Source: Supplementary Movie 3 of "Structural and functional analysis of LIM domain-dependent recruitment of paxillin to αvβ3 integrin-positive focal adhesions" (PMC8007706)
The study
The authors express normal or mutant β3 integrin in cultured NIH-3T3 mouse fibroblasts that have very little β3 integrin of their own, and ask how the adapter protein paxillin is recruited to, and held in, focal adhesions, the sites where integrins anchor the cell to the substrate.

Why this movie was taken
It is one of a set comparing live adhesions built with wild-type β3, β3 VE or β3 VE/YA integrin. This one shows β3 VE/YA, which carries a high-affinity talin-binding motif (VE) plus a tyrosine-to-alanine change at a putative paxillin-binding site. Cells co-express β3 VE/YA integrin tagged with GFP and paxillin tagged with mCherry. The display is a single merged panel; green is presumably the integrin and magenta the paxillin, with overlap appearing white (the colour key is not stated). Live confocal imaging with a 60x objective, in serum-containing medium, one frame per minute from 0 to 10 min (11 frames). Scale bar 10 µm.

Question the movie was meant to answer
How do adhesions containing this mutant integrin behave over 10 min, in position, shape and stability?

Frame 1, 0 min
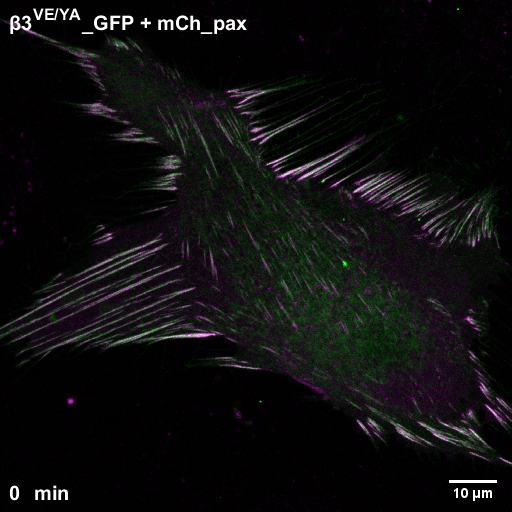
This fibroblast grips its substrate through αvβ3 integrins, whose extracellular heads bind matrix ligands such as the vitronectin and fibronectin supplied by serum. Inside, the short β3 tail binds talin, which links it to actin, and kindlin; paxillin joins as a scaffold for signalling and turnover. Normally, actomyosin tension enlarges adhesions, which then disassemble or slide as the cell moves. Here, VE strengthens talin binding while YA alters a putative paxillin-binding site, so the movie asks whether such adhesions stay put, slide or come apart.

At the start, the cell is well spread and heavily anchored. Mutant integrin and paxillin overlap in long, parallel adhesions at the edges, many exceeding 10 µm in the side protrusion, and in thinner streaks beneath the cell body aligned with its long axis, probably along stress fibres. Paxillin therefore still reaches these adhesions, perhaps through talin, kindlin or other partners, although a merged image cannot show how tightly it is held. Along the concave upper flank, paxillin is relatively enriched at the cell-facing ends, while thin integrin-rich, paxillin-poor strands continue outward. These are probably retraction fibres or integrin left behind as the edge withdrew, hinting at earlier inward sliding that one frame cannot establish.

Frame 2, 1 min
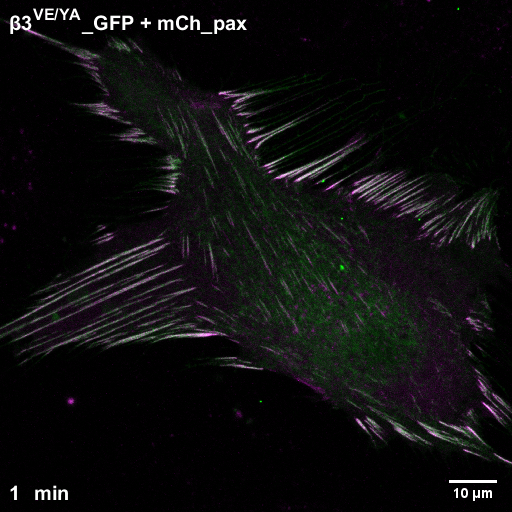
Actomyosin is pulling the concave upper flank inward, and its adhesions are following. The paxillin-rich, cell-facing ends shift roughly 0.5 to 1.8 µm toward the cell body in one minute, farthest at the top of the narrow neck. Extracellular specks stay put, so this is not stage drift. The outer integrin strands hold their positions, supporting the earlier suggestion that they mark previous attachments. The adhesions are therefore probably moving by turnover, with integrin-talin-paxillin assembling at the inner, actin-pulled end while the outer end loses paxillin faster than integrin, although dragging of bound integrins is also possible.

The long adhesions of the side protrusion barely move, and most streaks beneath the cell body persist. The same mutant integrin thus supports both stable and sliding adhesions, so local tension and edge retraction probably determine which occurs. Paxillin stays with the moving ends, but one minute cannot show how the VE or YA change contributes.

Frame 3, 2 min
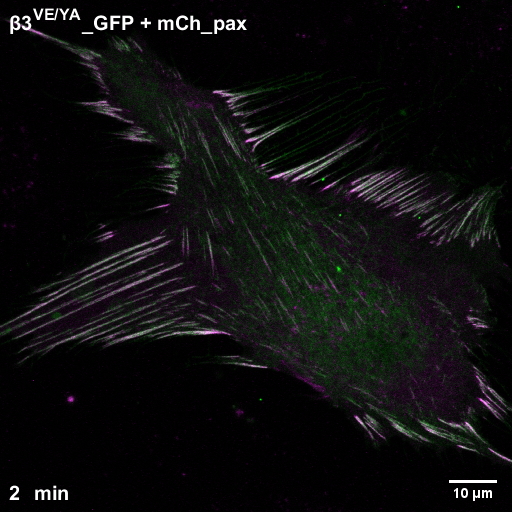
The cell keeps contracting along its flanks, and the paxillin-rich inner ends of the mutant-integrin adhesions keep pace. Beside the neck, several move another 0.6 to 1.4 µm or so toward the cell body, mostly along their own axes as expected for actomyosin pull. A common upward shift of about 0.4 µm in the extracellular specks is field drift and cannot explain this inward movement. The outer integrin strands largely stay behind, so continued sliding still fits inner-end assembly with slower loss of integrin at the rear.

On the opposite flank, neighbouring adhesions diverge: one above the side protrusion becomes visibly richer in paxillin, while a cluster nearer the neck loses its sharp streaks and becomes a diffuse, integrin-rich patch. Local tension probably reinforces the first while the second partly disassembles, though a small focus or membrane change could contribute. The side protrusion's long adhesions and most streaks beneath the body persist, so YA does not prevent paxillin from accumulating at individual sites.

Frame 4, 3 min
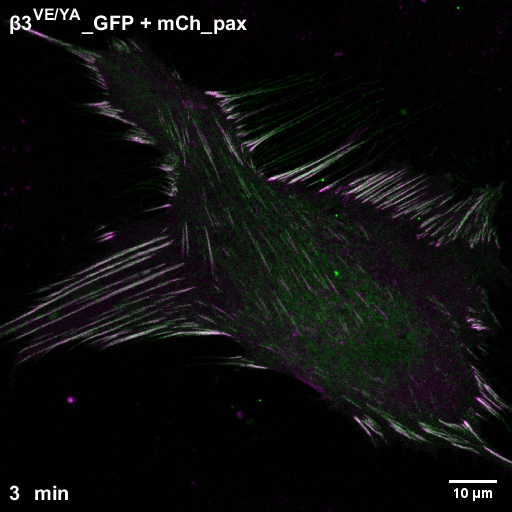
The concave flank keeps retracting, fastest next to the neck. There, small paxillin-rich adhesion ends move another 0.9 to 1.7 µm or so toward the cell, while extracellular specks shift only about 0.2 µm. The thicker adhesions just below advance less, about 0.5 to 0.7 µm. Large adhesions probably share the pull among more bound integrins, though edge geometry could also set their speed. Between these groups, fine integrin strands now bend along the cell border, as expected if their inner ends are carried sideways by the moving edge while their outer parts stay attached.

On the opposite flank, the diffuse patch loses about another quarter of its integrin, but a sharper foot containing both proteins remains; disassembly is probably continuing around a surviving contact, though membrane folding or focus may explain part of it. A small isolated focus above the side protrusion becomes richer in paxillin.

At the broad end, an integrin-rich rim lengthens along the cell margin and passes beyond the older adhesions there, so part of this edge is extending while the flank retracts. The side protrusion's long adhesions hardly change.

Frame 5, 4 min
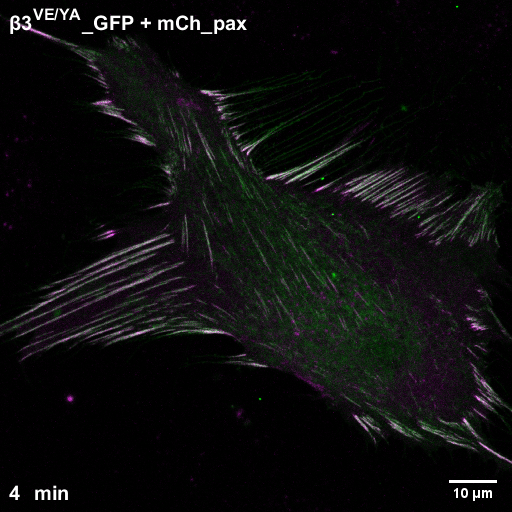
The neck is now being drawn in from both flanks. Along the concave flank, the paxillin-rich adhesion ends move another 1 µm or so toward the cell, with local variation, while the thicker adhesions below advance about 0.3 to 0.7 µm and those further along hardly move. The speed difference therefore persists. A streak beneath the neck, just behind this retracting edge, loses part of its far end while a more central one persists, so disassembly is local, perhaps because tension shifts as the edge arrives.

On the opposite flank, one adhesion cluster shortens from its outer end and another slides inward. The foot that had sharpened beside the neck now dims and compacts, leaving faint integrin-rich strands outside; this fits continued partial disassembly, with paxillin lost a little faster than integrin, although focus could contribute.

The broad end does the opposite: its integrin-rich rim shoots outward by at least 3 µm as thin membrane spreads behind it, and a small new adhesion starts to gain paxillin at the rim's base. The VE/YA integrin thus supports assembly at an advancing edge as well as turnover at retracting ones. The side protrusion's long adhesions hold nearly still.

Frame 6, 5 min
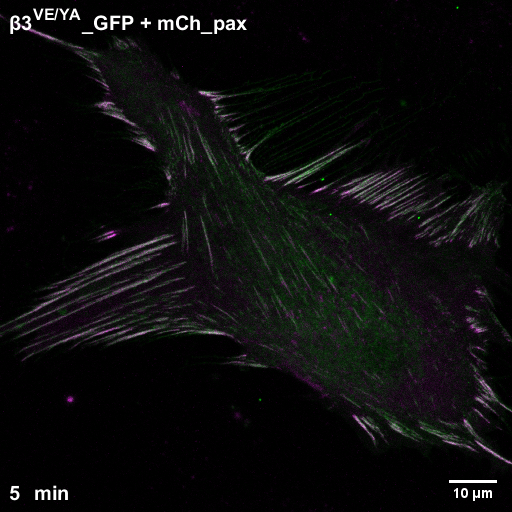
The neck's retraction slows this minute, although its edge still overtakes one of the adhesions beneath the cell. The streak just behind the concave border, already losing its far end, has largely gone while its more central neighbour persists. Both labels dim somewhat across the cell, but the neighbour stays clear, so this loss looks local. The VE/YA integrin's strong talin binding therefore does not stop disassembly, perhaps because that streak's actin cable lost tension as the edge swept in.

Along this border, most small paxillin-rich ends slide only about 0.2 to 0.8 µm inward, much like the thicker adhesions below, so their earlier lead has shrunk. The integrin strand trailing from the neck's lowest small adhesion bends more sharply, so its inner end is probably being carried along while its outer part stays attached.

On the opposite flank, a cluster's inner tip advances about 0.7 µm, the foot compacts further, and the streak above the side protrusion shortens from outside but keeps a paxillin-rich inner end. At the broad end, the new adhesion behind the extended rim keeps gaining paxillin despite the general dimming, so assembly continues there. The side protrusion's outer ends stay nearly fixed.

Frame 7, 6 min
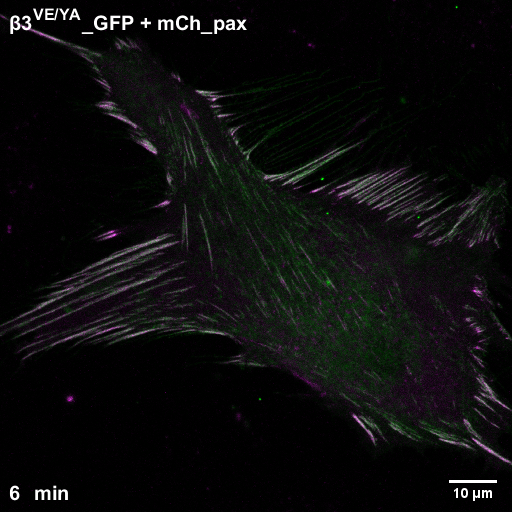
The concave flank contracts slowly and more evenly. The small paxillin-rich ends beside the neck move roughly 0.2 to 0.7 µm inward, and the thicker adhesions below up to about 0.5 µm. The earlier speed difference is therefore largely gone, so adhesion size alone probably does not set sliding speed; local pull and edge shape likely matter too. The outer integrin strands still stay behind.

At the broad end, adhesions turn over behind the extended rim. The new adhesion moves about 0.5 µm toward the body and gains more paxillin, while an older neighbour loses both proteins and a further small adhesion begins beside the first. This looks like replacement of adhesions as thin membrane spreads outward, with the young ones drawn back by actin flow or contraction, though actin itself is unlabelled. At the adjacent lower border, a slender adhesion also slides about 0.6 µm inward while longer streaks beside it scarcely move.

The side protrusion keeps its outer anchorage, but several of its long adhesions begin to look frayed into finer, overlapping streaks. The VE/YA adhesions thus assemble, slide, remodel and stay anchored in one cell, with paxillin present throughout.

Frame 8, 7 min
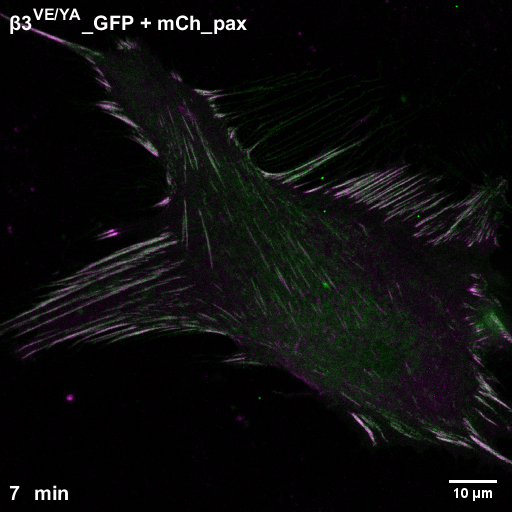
At its broad end, the cell shows a local burst of integrin signal around the slender rim that bounds its extended lobe. The patch is hazy and paxillin-poor, while the rim itself brightens in both proteins. It is therefore probably membrane carrying integrin, such as a ruffle, swelling or fold, rather than a new focal adhesion. A fainter integrin-only haze lay over the nearby cell body a minute earlier and is now gone, so an object drifting above the cell is also possible. Behind the rim, the young paxillin-rich adhesion gains paxillin, moves about 0.7 µm inward and stays compact, while the older neighbour keeps losing paxillin. Just above the lobe the margin instead draws in, so this end is reshaping, not simply retracting.

At the base of the neck, the inner end of the long adhesion extends about 1 to 2 µm and hooks along the cell border while its outer part remains straight, supporting sideways pull by the retracting edge. Most thicker flank adhesions shift 0.6 µm or less. The side protrusion's outer ends remain anchored as its long adhesions continue to fray into finer streaks.

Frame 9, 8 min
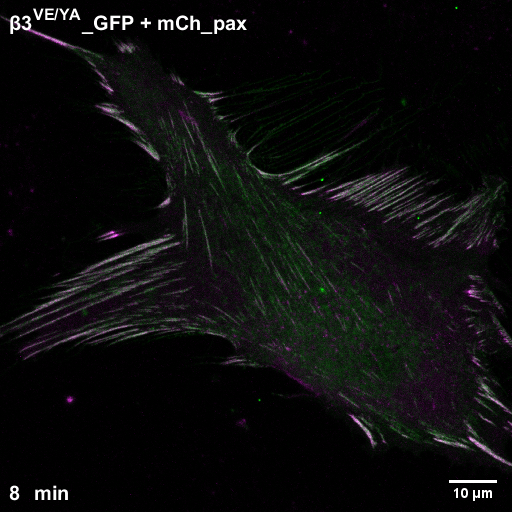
The integrin-rich haze at the broad end disappears within a minute, leaving the slender rim of the lobe dimmer and beaded, with both proteins along it. Such rapid loss, without breakup of the neighbouring adhesions, supports a transient membrane ruffle or swelling, or an object passing above, rather than a new adhesion. The lobe behind the rim now approaches the brightness of the cell body, as if it has filled in. The young paxillin-rich adhesion moves roughly another 0.5 µm inward, still compact, and the small one beside it gains both proteins. Just above, the margin draws in by about 2 µm. The cell is therefore building adhesions in one part of this end while withdrawing another.

At the base of the neck, the hooked inner end travels another 1 µm or so along the cell border, and one slender adhesion below it slides about as far. The thicker flank adhesions mostly move less than 0.5 µm, so pull is focused near the hook. On the opposite flank, the paxillin-rich foot beside the side protrusion starts to lose paxillin relative to integrin. Within the protrusion, the upper inner ends advance 0.5 to 0.9 µm while the outer ends stay anchored.

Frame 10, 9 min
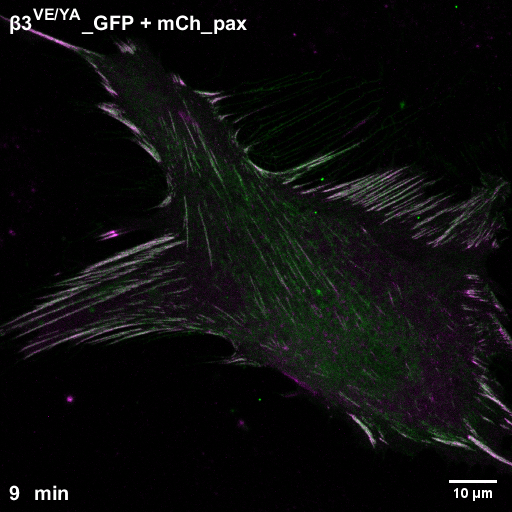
The neck's concave edge is still being drawn in, and the hooked adhesion at its base moves fastest. Its inner end travels roughly another 1 µm along the border, almost reaching the small adhesion above, which moves about 0.7 µm inward and becomes more compact. Drift is small. The outer strands stay in place, so actomyosin pull is probably still reshaping the inner ends of integrin clusters whose outer parts remain attached. The thicker flank adhesions advance only about 0.5 µm or less, and those just below the hook hardly move, so the pull remains uneven.

On the opposite flank, the compact foot beside the side protrusion loses more paxillin while its integrin remains, strengthening the case for partial disassembly with paxillin leaving first. At the broad end, the larger young adhesion slides only about 0.3 µm and stops gaining paxillin, while its smaller neighbour gains both proteins, so assembly is shifting along this margin. The side protrusion's outer anchorage and the main streaks beneath the body persist, although its upper inner ends advance about 0.5 µm. The VE/YA integrin still supports both durable anchorage and local turnover.

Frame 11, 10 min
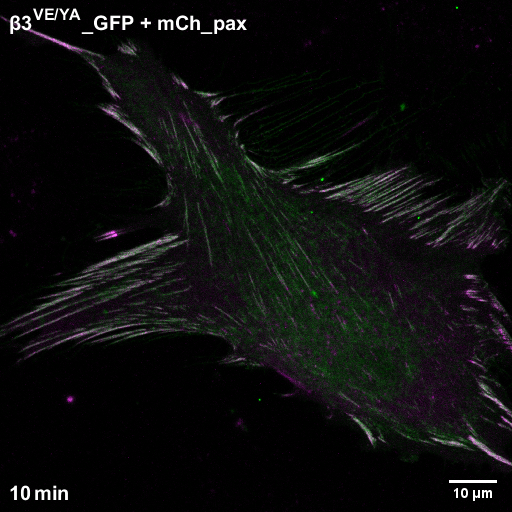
The concave flank contracts for another minute, and at the base of the neck the edge now pulls the hooked adhesion flatter. Its inner part spreads along the border toward the small adhesions above, and the gap between them narrows. Outer integrin strands mostly stay in place, although one near the neck bends more, so the moving edge is probably still tugging its inner end. The thicker flank adhesions creep inward by only about 0.2 to 0.5 µm.

At the broad end, the larger young adhesion nearly stops while its smaller neighbour gains still more paxillin, so assembly is probably shifting between sites behind the extended rim. On the opposite flank, the foot beside the side protrusion now loses integrin as well as paxillin. Below the protrusion, a small cluster shortens from its outer end, and beneath the nearby cell body several short streaks fan out, probably recent adhesions.

The protrusion's outer ends stay nearly fixed, but its upper long adhesions have drawn together into a thicker bundle with frayed streaks below. Over 10 min, VE/YA adhesions thus retain visible paxillin whether anchored, sliding or newly built; how far this reflects VE or YA needs the companion movies.

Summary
Αvβ3 integrins grip serum-supplied matrix ligands outside the fibroblast. Inside, talin couples their β3 tails to contractile actin, while paxillin joins as a scaffold. At 0 min, VE/YA integrin and paxillin share long edge adhesions and thin streaks beneath the body. From 1 min the concave flank retracts, probably under actomyosin tension. Its paxillin-rich inner ends move inward, by about 6 µm at the top of the neck, mostly in the first 4 min, while outer integrin-rich strands stay put. On the opposite flank, adhesions beside the neck compact by 3 min and are mostly gone by 5 min, and one streak beneath the neck disappears by then. An adhesion at the base of the neck hooks along the retracting edge from 7 min and flattens by 10 min.

The broad end advances in one part: an integrin-rich rim extends from 3 to 4 min, the lobe behind it fills in by about 8 min, and new paxillin-rich adhesions assemble there and slide inward as older ones fade. The margin just above retracts by about 4 µm. A slender adhesion at the lower border slides about 8 µm inward. The side protrusion stays anchored at its outer ends, but its upper inner ends advance about 3 to 4 µm and its long adhesions fray and bundle from 6 min.

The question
Largely answered for this cell. VE/YA adhesions do not behave uniformly. Flank adhesions slide inward, quickly from 0 to 4 min and slower afterwards; some bend along the edge (8 and 10 min), some shorten or disassemble (0 to 5 min beside the neck), and new ones assemble at the broad end (4 to 10 min). Many side-protrusion adhesions and streaks beneath the body last all 10 min. Visible paxillin remains in sliding, new and anchored adhesions, so YA does not abolish its presence there.

In the companion movies, tracked the same way with whole-field drift removed, paxillin-rich features shifted by a median of about 1.0 µm with wild-type integrin and 1.2 µm with VE, against 2.2 µm here. This agrees with a review describing unstable, rapidly sliding adhesions that paxillin can rescue (PMC9016114). One cell of each kind, here one that is retracting, cannot separate the mutation from the cell's own contraction. The merged display also cannot show binding strength, exchange rate, or whether sliding comes from dragged integrins or inner-end assembly.

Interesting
Retracting adhesions leave integrin behind with little paxillin, and the foot beside the side protrusion loses paxillin before integrin from 8 to 10 min. This could mean that released tension removes the scaffold before ligand-bound integrin. I am fairly sure of the pattern, less of the order, because one distal strand keeps paxillin to 10 min. Separate-channel ratio imaging, with a membrane marker to identify retraction fibres, would test it.

Paxillin becomes clearly enriched in an isolated focus above the side protrusion; in the strand at the tip beyond the neck both proteins build up, paxillin slightly more. Local tension could recruit it as the neck narrows. The enrichment in the focus looks real; the cause is a guess. Traction-force imaging with acute myosin inhibition would test it.

Two bright, GFP-only puncta over the cell body travel about 6.5 and 9 µm, one along the concave flank toward the neck and the other toward the opposite flank. A hazier GFP-only spot in the side protrusion moves about 11 µm toward the body, while specks on the substrate stay fixed. They could be integrin-carrying vesicles, or surface particles carried by cortical flow. The motion is clear, their identity is not. Z-stacks with endosome and actin markers, plus surface labelling, would distinguish these.

